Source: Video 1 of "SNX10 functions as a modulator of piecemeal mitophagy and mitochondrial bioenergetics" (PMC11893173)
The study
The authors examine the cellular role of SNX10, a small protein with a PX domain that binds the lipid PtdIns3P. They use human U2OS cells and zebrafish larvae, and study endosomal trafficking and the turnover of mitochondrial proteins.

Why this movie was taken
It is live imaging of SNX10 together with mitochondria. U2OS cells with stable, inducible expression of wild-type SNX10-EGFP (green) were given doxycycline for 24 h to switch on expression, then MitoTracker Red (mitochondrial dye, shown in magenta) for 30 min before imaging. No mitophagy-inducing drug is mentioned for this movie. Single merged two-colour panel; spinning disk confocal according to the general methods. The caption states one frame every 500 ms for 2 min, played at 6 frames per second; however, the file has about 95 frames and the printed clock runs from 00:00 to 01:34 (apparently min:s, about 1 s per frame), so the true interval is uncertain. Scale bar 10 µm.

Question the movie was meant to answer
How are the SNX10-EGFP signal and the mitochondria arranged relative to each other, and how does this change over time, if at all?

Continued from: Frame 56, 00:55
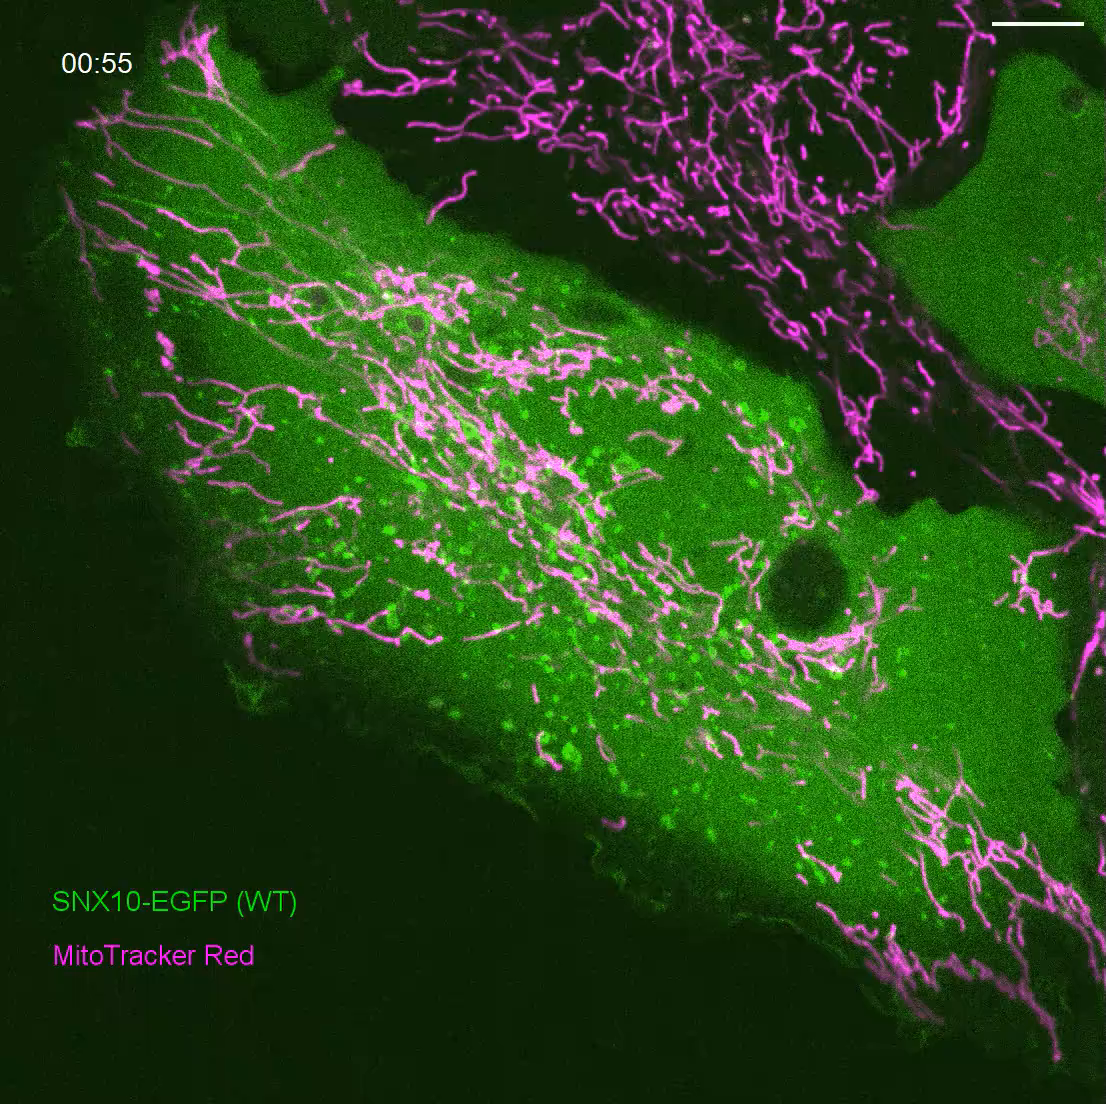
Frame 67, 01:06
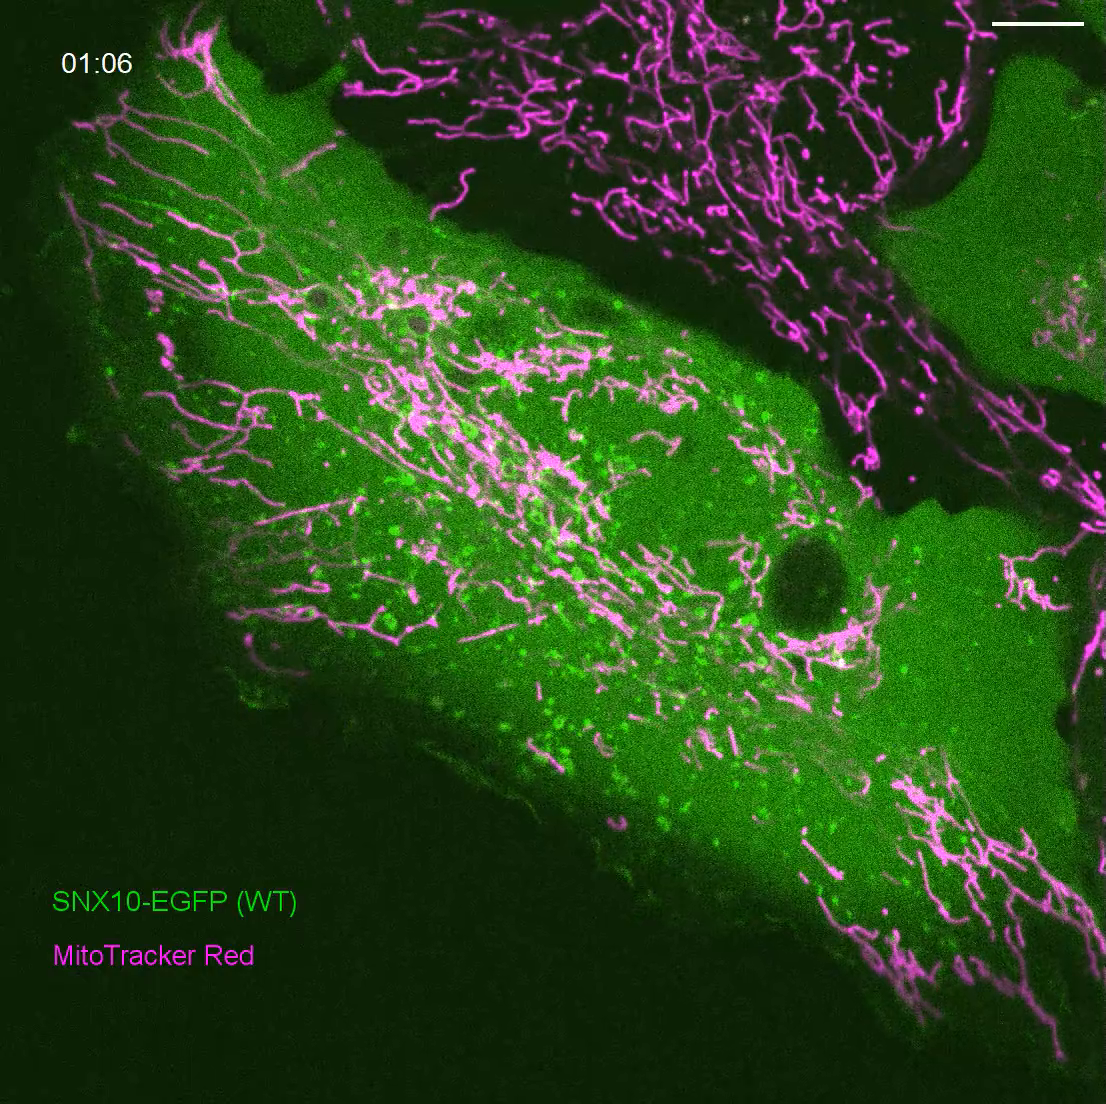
Two mitochondria at the lower left now join end to end, probably by fusion. The long forked tubule and the short mitochondrion, separate for most of the first minute, form one continuous MitoTracker outline from 00:56 and move together to 01:06. A third tubule touches the new branch at about 01:01–01:02 and pulls off again, leaving a short spur. Tight end-to-end contact could mimic fusion without matrix mixing, but shared movement supports a true connection. The SNX10 vesicle in the fork stays there throughout, so the join happens near SNX10, though nothing shows that SNX10 causes it.

Near the lower margin the hooked mitochondrion straightens into a rod but keeps SNX10 company. Its older vesicle leaves the opening bend from about 00:59, whereas the newly arrived cluster remains against its tail at 01:06, only slightly smaller. Contacts with one mitochondrion therefore have different lifetimes. The SNX10-rimmed compartment over the probable nucleus also persists beside the branched mitochondrion.

Overlapping SNX10–MitoTracker signal strengthens again among the mitochondria below the vacuole. Vesicles may revisit this crowded region, though superposition is equally plausible and no budding is visible. The wider network and vacuole hold steady.

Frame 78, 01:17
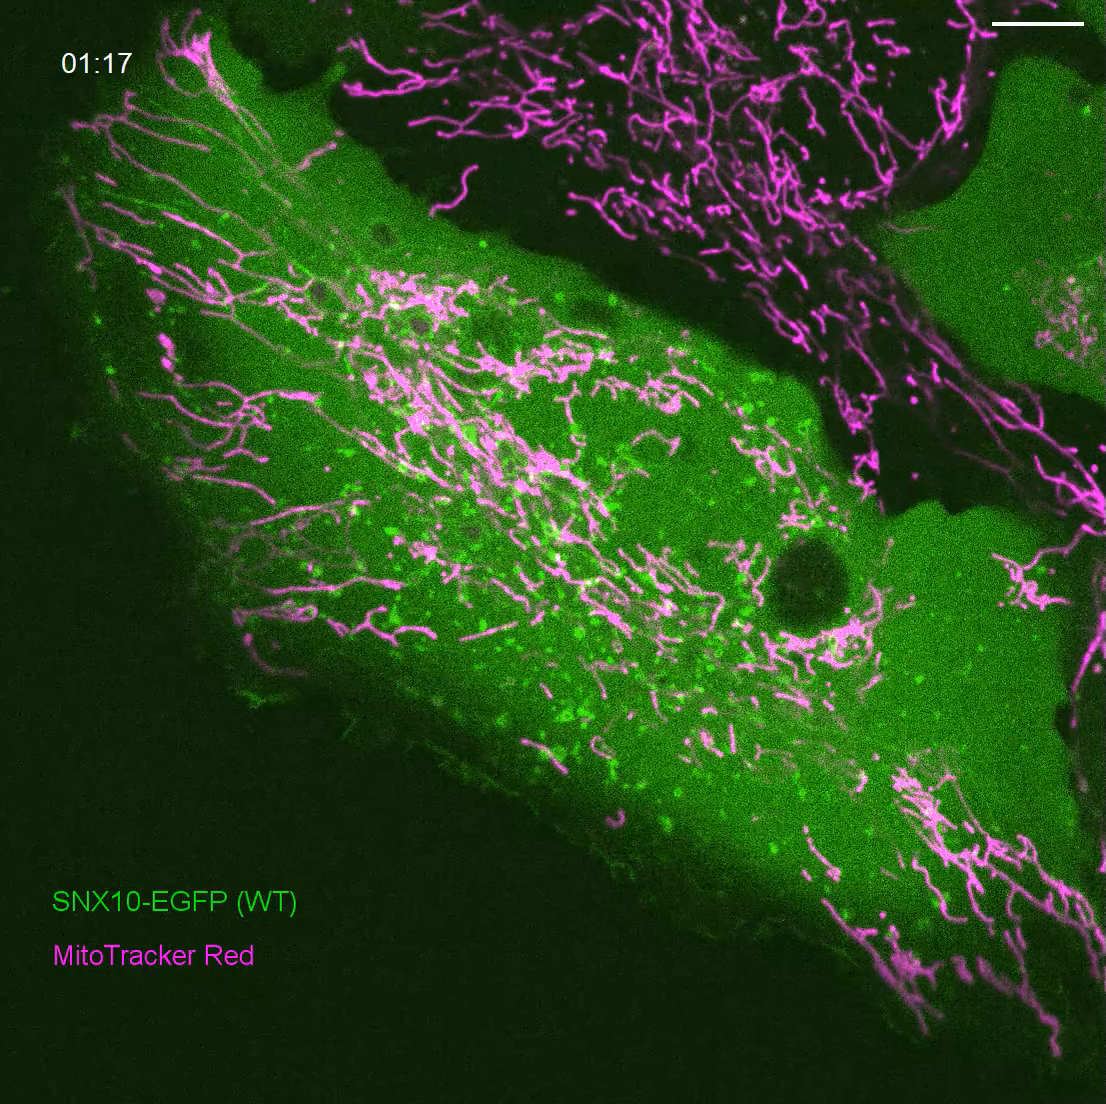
Mitochondria reorganise at two places where SNX10 vesicles are also present. Beside the probable nucleus, a small mitochondrial fragment forms a cup around an SNX10 vesicle from about 01:07. A branched mitochondrion on one side straightens, its tip advancing by only about half a micrometre, while a side branch of the dense band on the other side lengthens by roughly a micrometre and bends toward the cup. By 01:15–01:17 the SNX10 vesicle lies between the cup and the straightened tip. The three pieces are lining up end to end, probably along one microtubule or cell process; fusion cannot be claimed.

At the lower left, the mitochondrion that had just gained a partner now parts from its older neighbour at the opposite end. The gap is clear by 01:09 and about a micrometre wide by 01:11. Fusion followed by fission is a common pairing in other cells (PMC3359327), and fission is probable here, though a thin out-of-focus link is possible.

Near the lower margin an SNX10 body stays in the bend of the straightening rod and looks ring-like. At 01:15 vesicles form a brief chain from it toward the neighbouring mitochondrion, whose loop begins to widen. The SNX10-rimmed compartment over the probable nucleus persists, the overlap below the vacuole fades, and the vacuole is unchanged.

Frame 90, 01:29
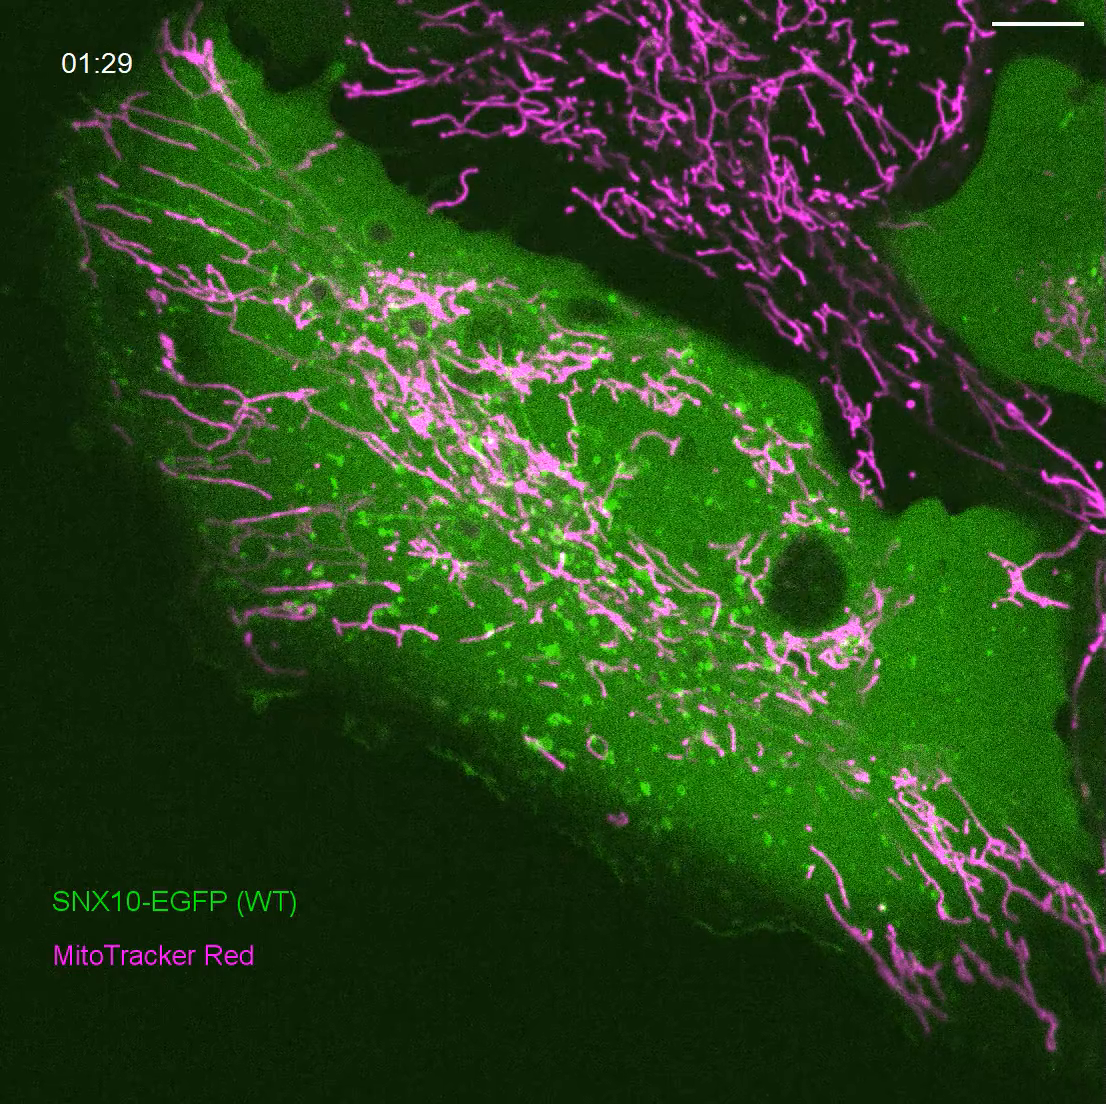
The mitochondrion near the lower margin that began as a ring is a ring again. Its narrow loop widens until about 01:25 and stays open to 01:29. Its long dimension has changed little through the ring, rod and ring stages, so it more probably tilted or was squeezed flat and released than opened and re-fused. SNX10 vesicles touch its edge, but none is clearly captured inside. The neighbouring mitochondrion is now a nearly straight rod, with the ring-like SNX10 body still against its side.

In the dense mitochondrial band beside the probable nucleus, SNX10-EGFP coincides with a short mitochondrial side branch from about 01:19 and is still there at 01:29. The two signals share a rod shape nearly 2 µm long. An SNX10 tubule docked along the branch is plausible, but superposition still competes and no budding or uptake is visible.

Nearby, the side branch from the dense band meets the cup-shaped fragment by about 01:20–01:22, and an SNX10 vesicle fills the small gap between that fragment and the straightened mitochondrion beyond it. The larger SNX10-rimmed compartment loses its clear outline from about 01:21, through collapse, fusion or movement out of focus. The wider network and vacuole hold steady.

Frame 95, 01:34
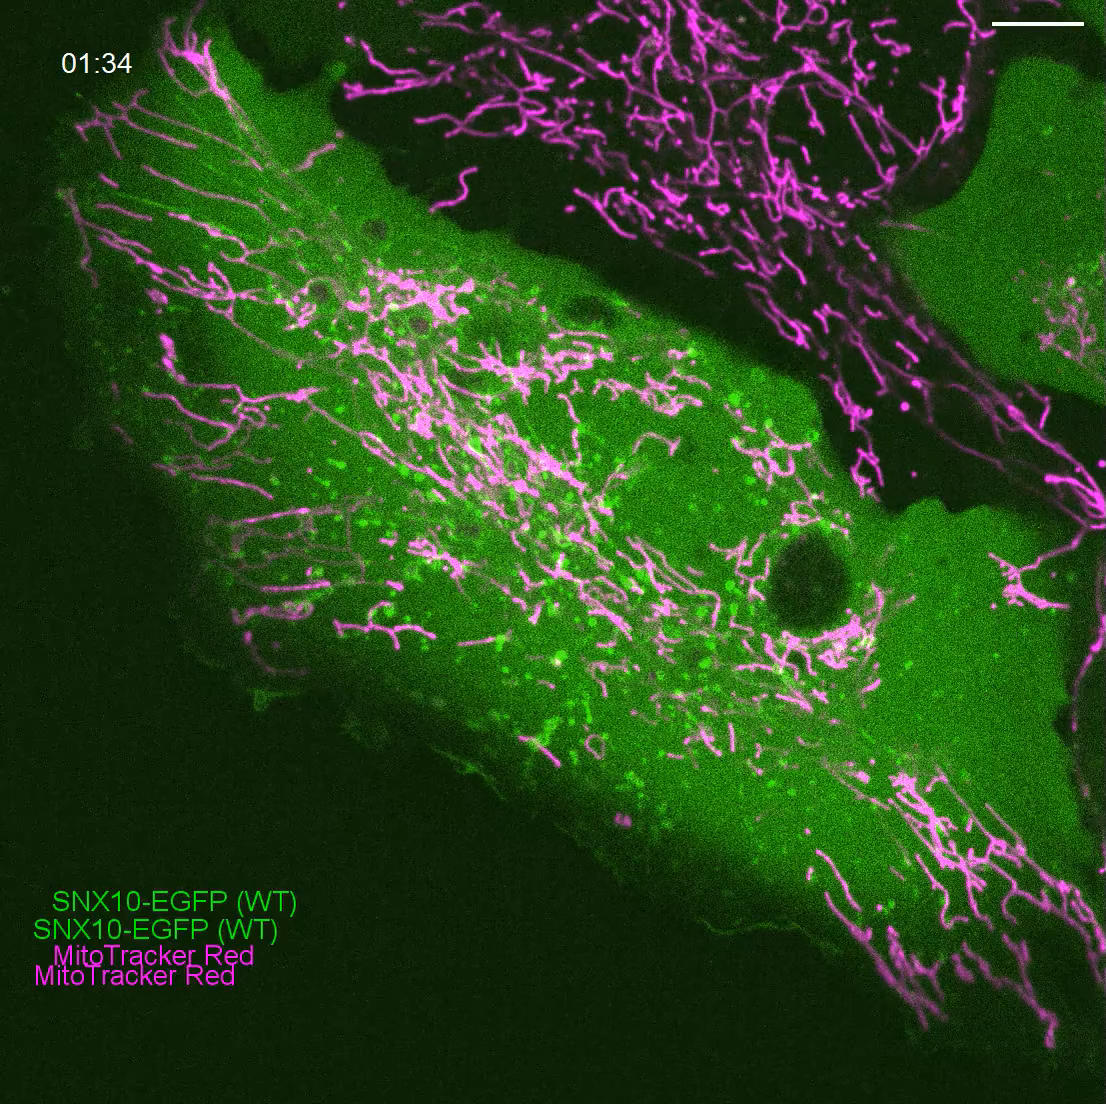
The SNX10 vesicles keep exchanging neighbours over these last five clock seconds, while the longest-lived contacts hold. In the dense band beside the probable nucleus, SNX10-EGFP still coincides with the short mitochondrial side branch at 01:34, a little dimmer, so that association has lasted at least 15 clock seconds. Near the lower margin the ring-like mitochondrion becomes more angular, and an SNX10 body remains against the neighbouring rod. The SNX10 vesicle between the aligned mitochondrial tips beside the nucleus is also still in place. Another overlapping spot appears among the lower vesicles, without visible budding.

At the lower left, SNX10 signal stays within a folded mitochondrion, and a vesicle sits at the end of a short rod nearby. The gap between the folded piece and the joined, branched mitochondrion is now about 2 µm, which makes a true separation more likely.

Together, the movie shows SNX10 vesicles beside mitochondria for periods from seconds to more than a minute, rather than coating them. It does not establish tethering, cargo transfer or mitophagy. The probable vacuole and overall network remain essentially unchanged.

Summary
In these U2OS cells, SNX10-EGFP is partly soluble and partly on mobile puncta. These are probably endosomes held through PtdIns3P, which the PX domain binds (PMC5589552). SNX10 also rims larger compartments, including one of about 2–2.5 µm over the probable nucleus that is clear from about 00:05 to 01:17. The vesicles share crowded cytoplasm, and probably microtubules, with MitoTracker-positive mitochondria, lying between and against them without coating them.

Near the lower margin, one mitochondrion goes from ring (00:00) to rod (00:35) and back to ring (01:25) at nearly constant length, so it probably flattened or tilted. An SNX10 cluster lies flush against it until about 00:40, crosses to the neighbouring hooked mitochondrion by about 00:54, and is still there at 01:06. That second mitochondrion has SNX10 beside it throughout. At the lower left, two mitochondria join end to end at 00:56, probably by fusion, and the joined piece separates from an older neighbour from about 01:09. Beside the probable nucleus, three mitochondrial pieces line up by about 01:20 with an SNX10 vesicle at one junction. The large vacuole persisted throughout. Clock seconds may not be true seconds, so durations are provisional.

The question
The movie answers this partly. SNX10 puncta are separate from mitochondria but often lie beside them, and proximity is dynamic. Some contacts last seconds; others last more than a minute, such as the vesicle in the fork of the lower-left tubule (00:00 to at least 01:17). Clusters can move from one mitochondrion to another (00:40–00:54).

Contacts are not detectably more frequent than chance in this cell. In six sampled frames, 52–62% of puncta touched or nearly touched a mitochondrion, against 52–57% after the same puncta were displaced by 2–4 µm. An added quarter of puncta moved onto mitochondria would have shown, so a smaller tethered fraction remains possible. The movie does not show tethering or delivery of mitochondrial material. Overlaps beside the vacuole (about 00:16 to beyond 00:55) and in the dense band (01:19–01:34) are candidates for docking or uptake, but superposition in one focal plane explains them equally well. There is no lysosome marker or control cargo.

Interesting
First, several round compartments of about 2 µm exclude SNX10-EGFP in the upper cytoplasm. One has a bright SNX10 rim and keeps its size from start to end, while others drift, fade and sharpen again. Focus therefore explains much of their apparent growth, although SNX10 overexpression does induce vacuoles in other cells (PMC5589552, PMC13119817). Confidence is moderate. Z-stacks with Rab5, Rab7 and LAMP1, at several doxycycline doses, would test this.

Second, the expressing neighbour at the edge of the field has a smooth SNX10-EGFP signal with few puncta. PtdIns3P or endosome abundance may differ between cells, or its endosomes may lie out of plane. Confidence is moderate for the difference, low for its cause. A PtdIns3P probe, VPS34 inhibition and full cell volumes would help.

Third, a mitochondrial tip in the cell's tapering end near the lower margin withdraws about 3.5 µm between 00:00 and 01:34, mostly after 00:45, and its end kinks as it does so. Retrograde motor transport or retraction of that end could explain it. Confidence is moderate. Microtubule and membrane markers with dynein inhibition would distinguish them.

